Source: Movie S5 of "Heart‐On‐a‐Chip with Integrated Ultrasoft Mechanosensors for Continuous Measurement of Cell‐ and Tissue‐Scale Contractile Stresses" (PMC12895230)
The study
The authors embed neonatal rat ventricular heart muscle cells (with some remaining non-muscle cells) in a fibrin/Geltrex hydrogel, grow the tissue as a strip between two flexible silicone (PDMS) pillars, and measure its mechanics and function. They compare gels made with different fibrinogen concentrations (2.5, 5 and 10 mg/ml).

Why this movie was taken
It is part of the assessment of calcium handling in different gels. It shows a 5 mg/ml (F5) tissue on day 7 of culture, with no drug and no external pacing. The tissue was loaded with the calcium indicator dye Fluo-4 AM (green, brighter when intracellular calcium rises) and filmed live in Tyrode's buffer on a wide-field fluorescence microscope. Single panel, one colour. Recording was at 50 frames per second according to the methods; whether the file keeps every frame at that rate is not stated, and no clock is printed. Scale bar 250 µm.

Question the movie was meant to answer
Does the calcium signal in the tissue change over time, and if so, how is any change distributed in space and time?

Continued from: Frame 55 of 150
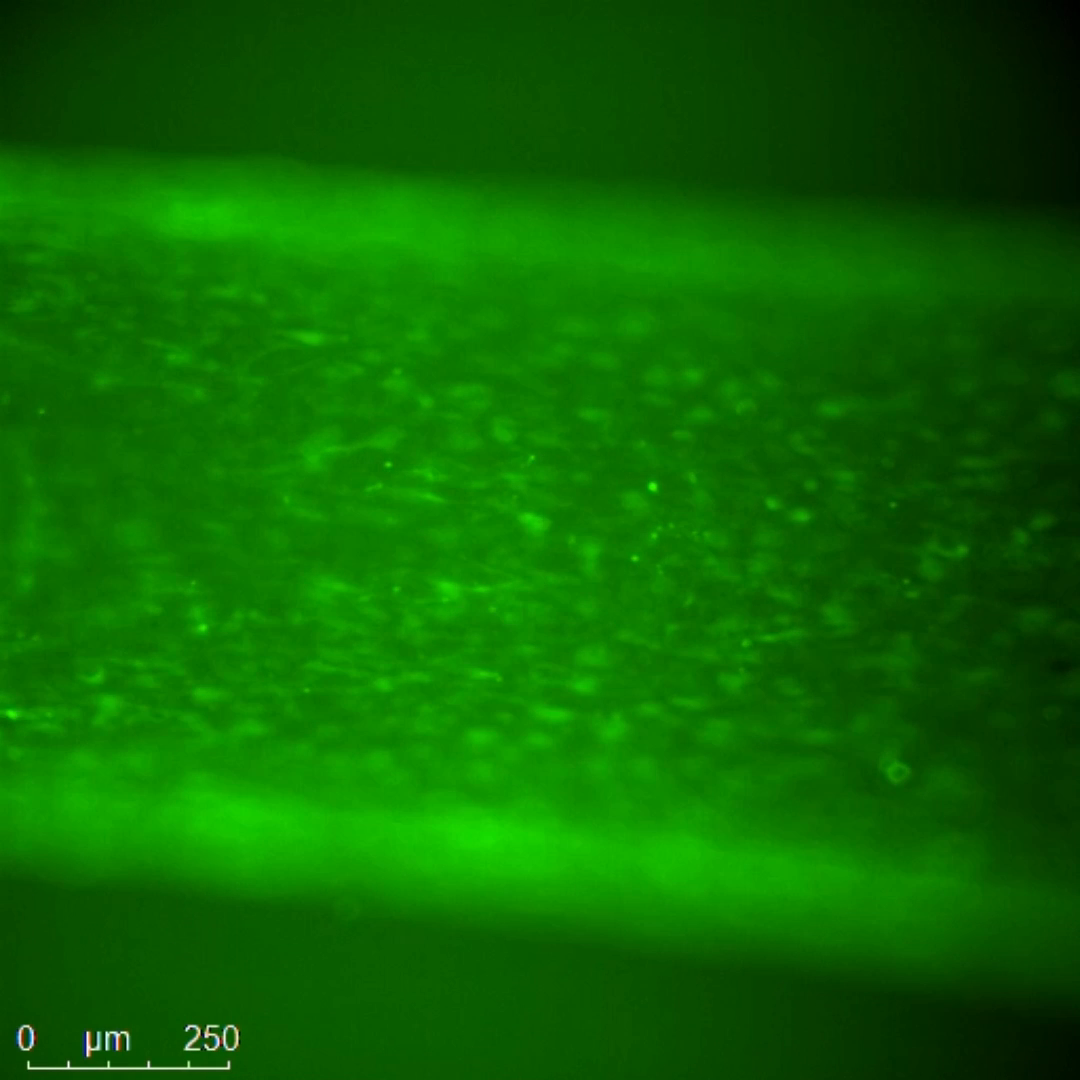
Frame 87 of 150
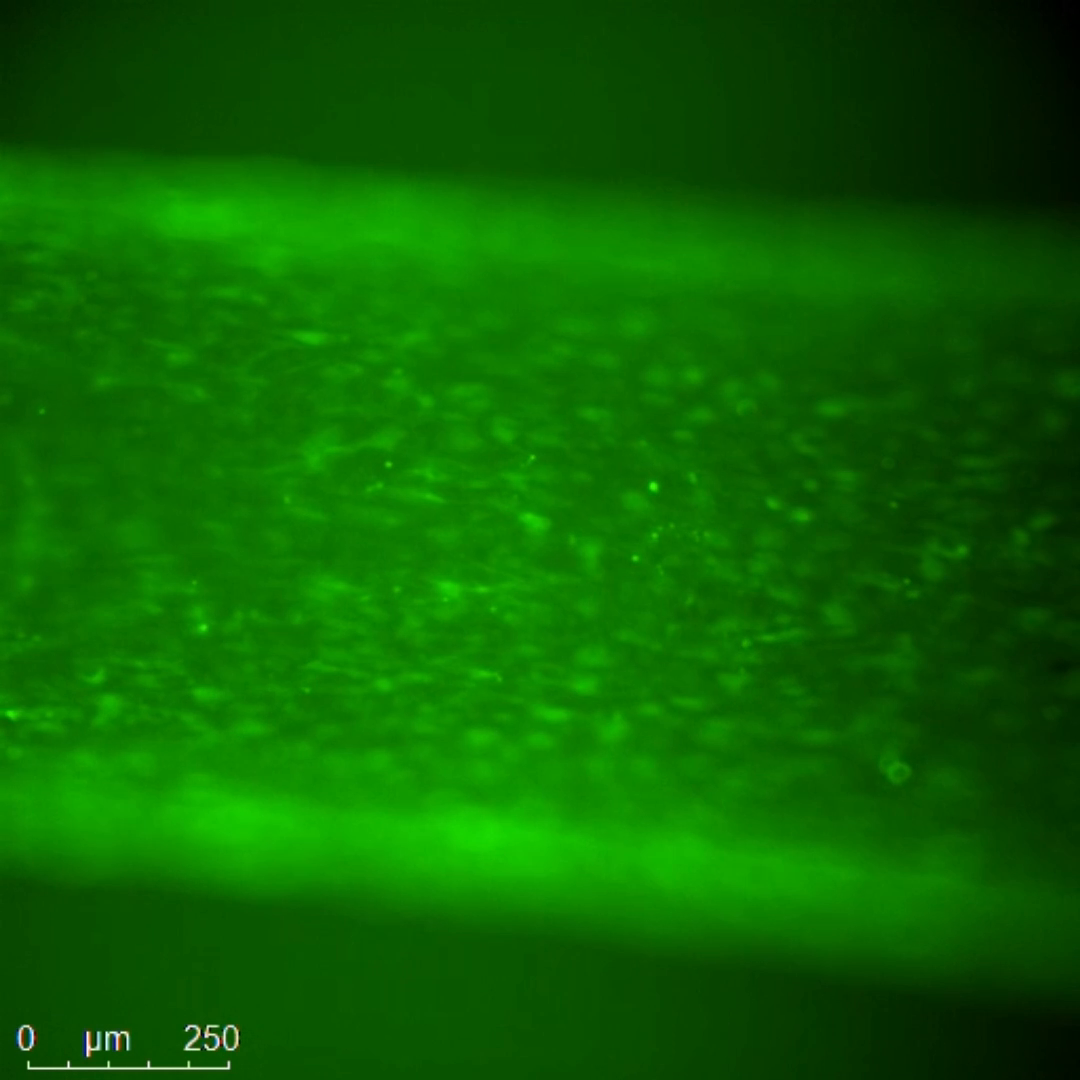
The tissue holds its pacemaker rhythm and its direction of activation, and returns to almost the same state after each beat. Upstrokes caught early, at frames 65 and 73, again show the same end ahead: about 28% against 11% of the rise, then 50% against 34%. Fluo-4 is low in frames 79-81, starts up in frame 82, is near its peak in frame 83 in the margins and the interior, then decays through frame 87. With upstrokes at frames 50 and 82, four cycles of about eight frames fit between them, matching the earlier rate. The same slender cells brighten, and no region drops out or fires separately.

Landmarks jerk about 6 µm toward the leading end in frame 82, before Fluo-4 peaks, while their spacing is still at its resting value or slightly wider. Muscle toward that end is probably activated slightly earlier and pulls this region before it shortens itself. They have slid back past their starting point by about frame 85.

Frames 55 and 87, close in phase, show cells in nearly the same positions, so the gel and pillars restore the strip without visible creep. The gel-free surroundings dim too, so the slight dimming gives no evidence of failing calcium release.

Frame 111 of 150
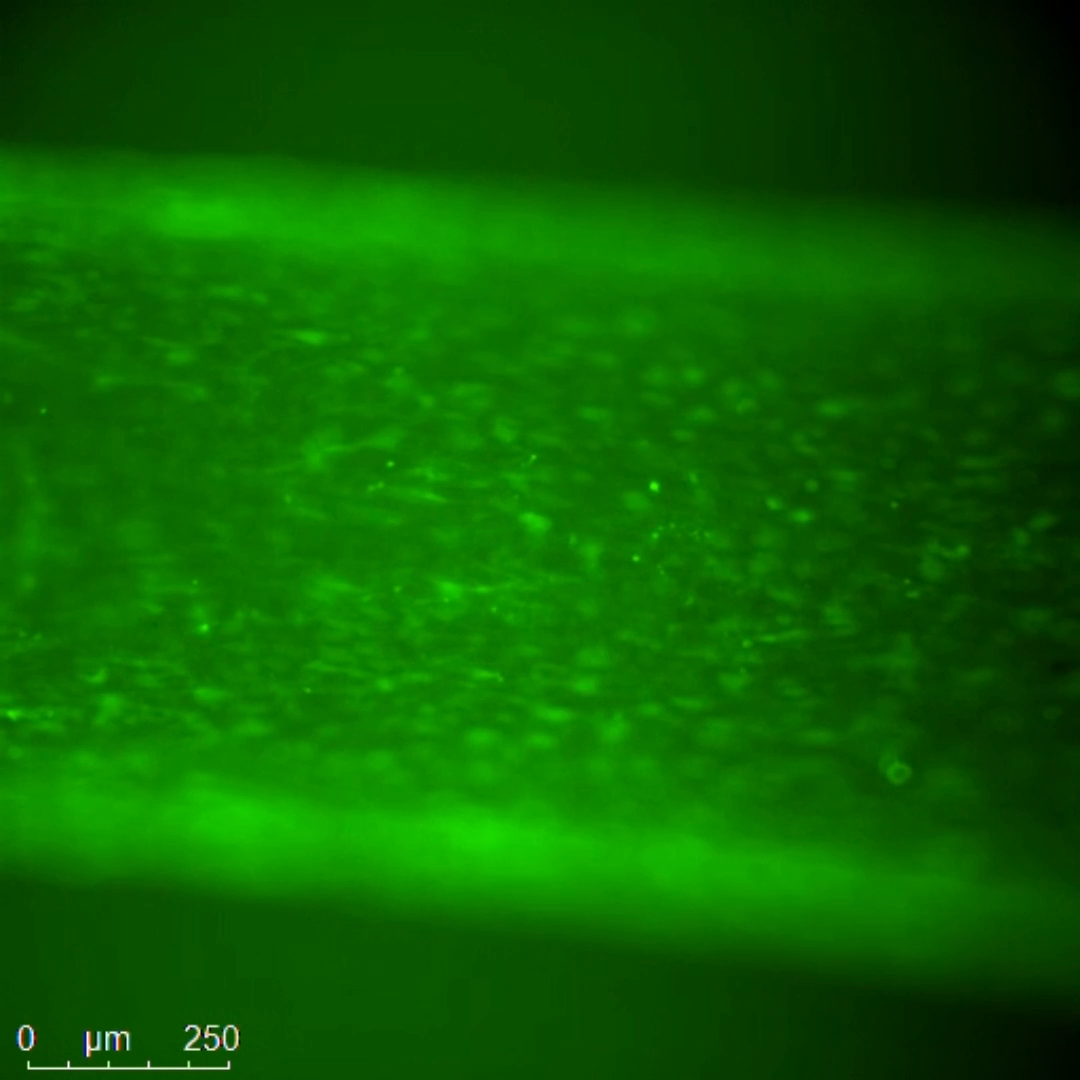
The strip still beats steadily, and each beat recruits the same myocytes in the same order. Fluo-4 is low in frames 103-104, begins to rise in frame 105, is almost at its peak in frame 106, then declines through frame 111. In frame 105 interior cells toward the leading end have completed about 36% of their rise and those toward the other end about 15%, so excitation again seems to enter from that end. With upstrokes starting at frames 82 and 105, three cycles of about eight frames fit, so the pacemaking source shows no clear slowing. Slender cells near one margin and in the interior light up and fade again; no region drops out.

The slide toward the leading end has two parts. The small movement into frame 104 comes with calcium low and spacing still recovering, as expected for late recoil from the previous beat. The larger one, about 3.5 µm in frame 105, accompanies the first calcium rise and stretches this region slightly, as expected if muscle nearer the leading end shortens first. The tissue itself shortens from frame 106 and has slid back past its starting point by frames 109-110.

Frames 87 and 111 match within a few micrometres and differ little in brightness, so neither calcium handling nor the gel's elastic return shows clear deterioration.

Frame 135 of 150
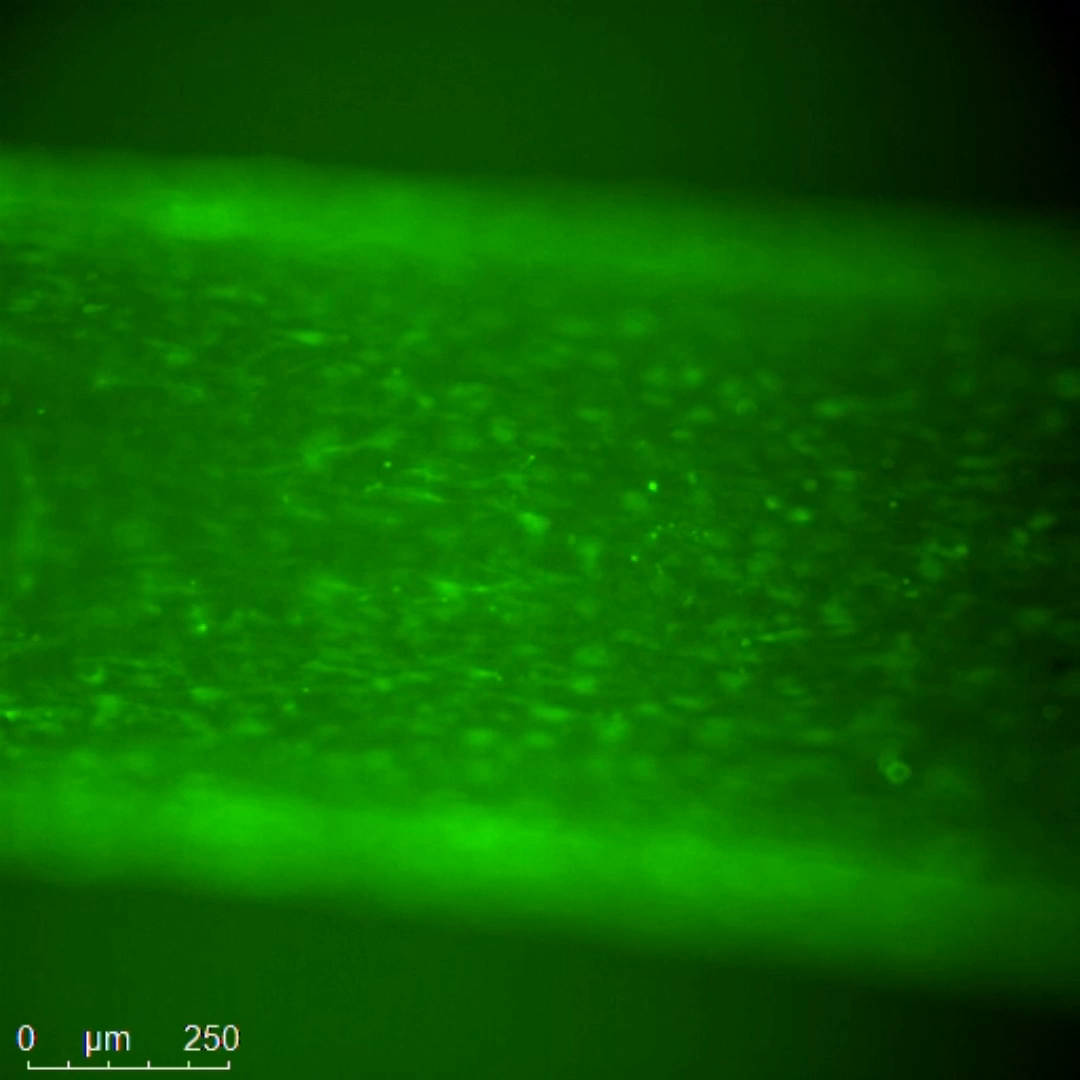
The tissue keeps its spontaneous beat going with no clear change in rhythm, recruitment or recovery. Fluo-4 is low in frames 127-129, jumps in frame 130 in both margins and the interior, peaks near frame 131, then falls through frame 135. Sampling caught the upstroke earlier in frame 113, where the same end is ahead once more, at about 57% of its rise against 40% at the other; in frame 130 the lead is nearly gone because the rise is almost complete. Between the upstrokes at frames 106 and 130, three cycles of about eight frames fit. The same slender cells near one margin light up and fade, and no region drops out or fires an extra beat.

The strip slides about 3.5 µm along its axis into frame 128, while Fluo-4 is still low and landmarks are moving back apart to their resting spacing. That is the same point in the cycle as the relengthening seen at frame 9, so this early movement is late recoil from the previous beat rather than a pull by earlier-activated muscle. A separate jerk of about 6 µm then accompanies the calcium rise.

Frames 111 and 135, close in phase, differ by only a few micrometres and very little in brightness. Calcium release and clearance, and the elastic return of gel and pillars, therefore appear stable.

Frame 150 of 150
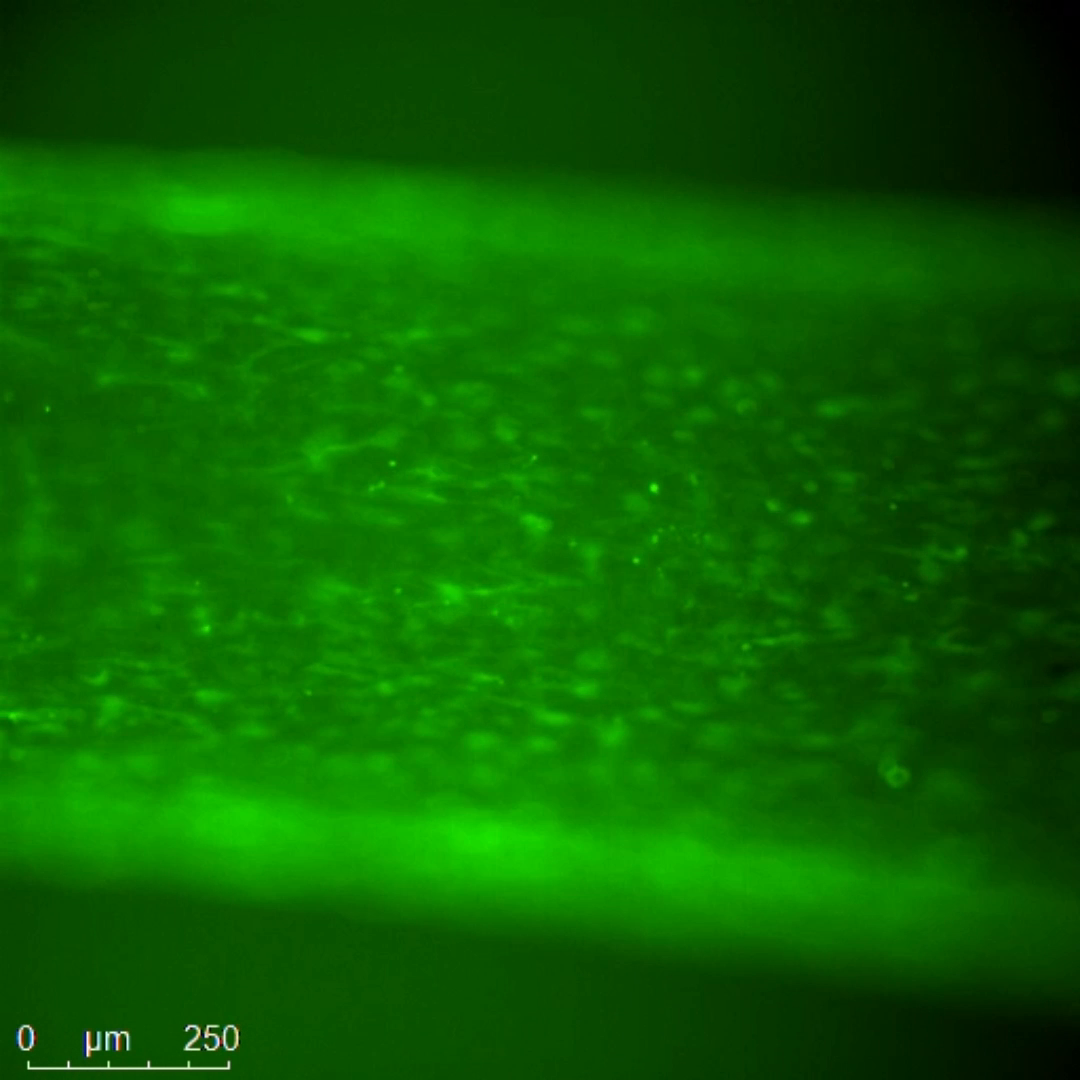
The tissue completes another spontaneous beat and ends the movie with calcium falling but its shortening still almost at its maximum. Fluo-4 is low in frames 143-145, jumps in frame 146 in both margins and the interior, stays high in frame 147, then declines more slowly. Since the upstroke at frame 130, two cycles of about eight frames fit, so the pacemaking rhythm holds to the end.

Compared with frame 135, the visible strip is shorter by roughly 0.45% and about 1.5% wider, and slender cells near one margin are easier to see. Frame 150 falls one to two frames earlier in its beat, which explains this without invoking lasting contracture: width has only just begun to recover, while relengthening has not yet started. Frame 142, one cycle earlier, nearly matches it in position and brightness.

Calcium therefore changes as a repeating, tissue-wide transient that recruits the same cells, probably through gap-junction coupling. In this last beat sampling caught the rise almost complete everywhere, but upstrokes caught earlier, as at frames 10, 65 and 113, show one end leading slightly. No region fires independently, and uncalibrated Fluo-4 does not give absolute calcium.

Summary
The strip works as a spontaneously beating, coupled muscle. Myocytes beyond one end of the visible region probably pace it, and gap junctions probably carry the excitation along. Each excitation would release calcium from the sarcoplasmic reticulum, switch on crossbridges, and end as SERCA and the sodium-calcium exchanger clear the calcium; these molecular steps are known from other work.

Fluo-4 rises at frame 3, then about every eight frames (including 26, 50, 82, 106, 130 and 146), giving 19 regular upstrokes. Each rises within one or two frames and falls over several. The tissue is first pulled toward the leading end, then shortens by about 0.6% and widens by about 2%. Shortening peaks two to three frames after calcium does (frames 5-6) and is undone by frame 9, as pillars and probably gel pull the muscle back. Rhythm and recovered position hold to frame 150. The gel-free surroundings dim by about a quarter while the transient keeps its size, so bleaching or illumination drift explains the dimming better than failing calcium handling.

There is no printed clock, and the file appears to omit one recorded frame about every ten. At 50 recorded frames per second the rate would be about 5.7 beats per second; other rat engineered heart tissue beats at 4.4-4.6 Hz within bursts (PMC4160570). The true rate is unknown.

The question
Yes, calcium changes over time, as a regular transient that repeats about every eight frames. In space, margins and interior all take part in every beat, and no region fires independently. The rise is nearly simultaneous but not perfectly so. Whenever sampling caught an early upstroke (frames 10, 33, 65, 73, 105, 113), the same end was ahead, for example about 40% of its rise against 20% at frame 10. Combining all beats, the far end lags by roughly a tenth of a frame over about 1 mm, and the mid-interior lags the margins by a similar amount.

The movie answers the timing clearly in frames, but only partly in seconds. It shows the direction of activation with moderate confidence. Speed is poorly constrained: a lag this small would mean some tens of cm/s if frames were 20 ms apart, within or above the 9-22 and 20-170 cm/s reported for neonatal rat tissues (PMC7239907, PMC12004971). Out-of-focus light and uncalibrated dye prevent reliable cell-by-cell amplitudes or absolute calcium.

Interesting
1. Cells respond unequally. Elongated cells visible at peak calcium brighten on average by about 10%, rounder ones by about 6%, with wide overlap, and some intense spots hardly change. Slender cells near one margin brighten before the strip widens and fade while it is still wide, so focus alone does not explain them. The weak responders could be non-muscle, poorly coupled or dying cells, with low confidence. Motion-corrected confocal imaging followed by troponin, vimentin and connexin-43 staining would test this.

2. One spot on the kymograph line brightens a few frames after each upstroke. An elongated object that stays bright throughout is carried into the line as the tissue slides, so this is motion and not late calcium release. Confidence is high; any fixed measuring point in this tissue carries the same risk. Repeating with blebbistatin to stop contraction would remove it.

3. The strip slides along its axis in two distinct episodes before it shortens. While calcium is low (frames 8-9, 128), it recoils from the previous beat. As calcium starts up (frames 10, 105), it is pulled toward the leading end and slightly stretched, so muscle there probably contracts first; unequal pillars could add to this. Filming both pillars with faster calcium imaging, across fibrinogen concentrations, would test it.

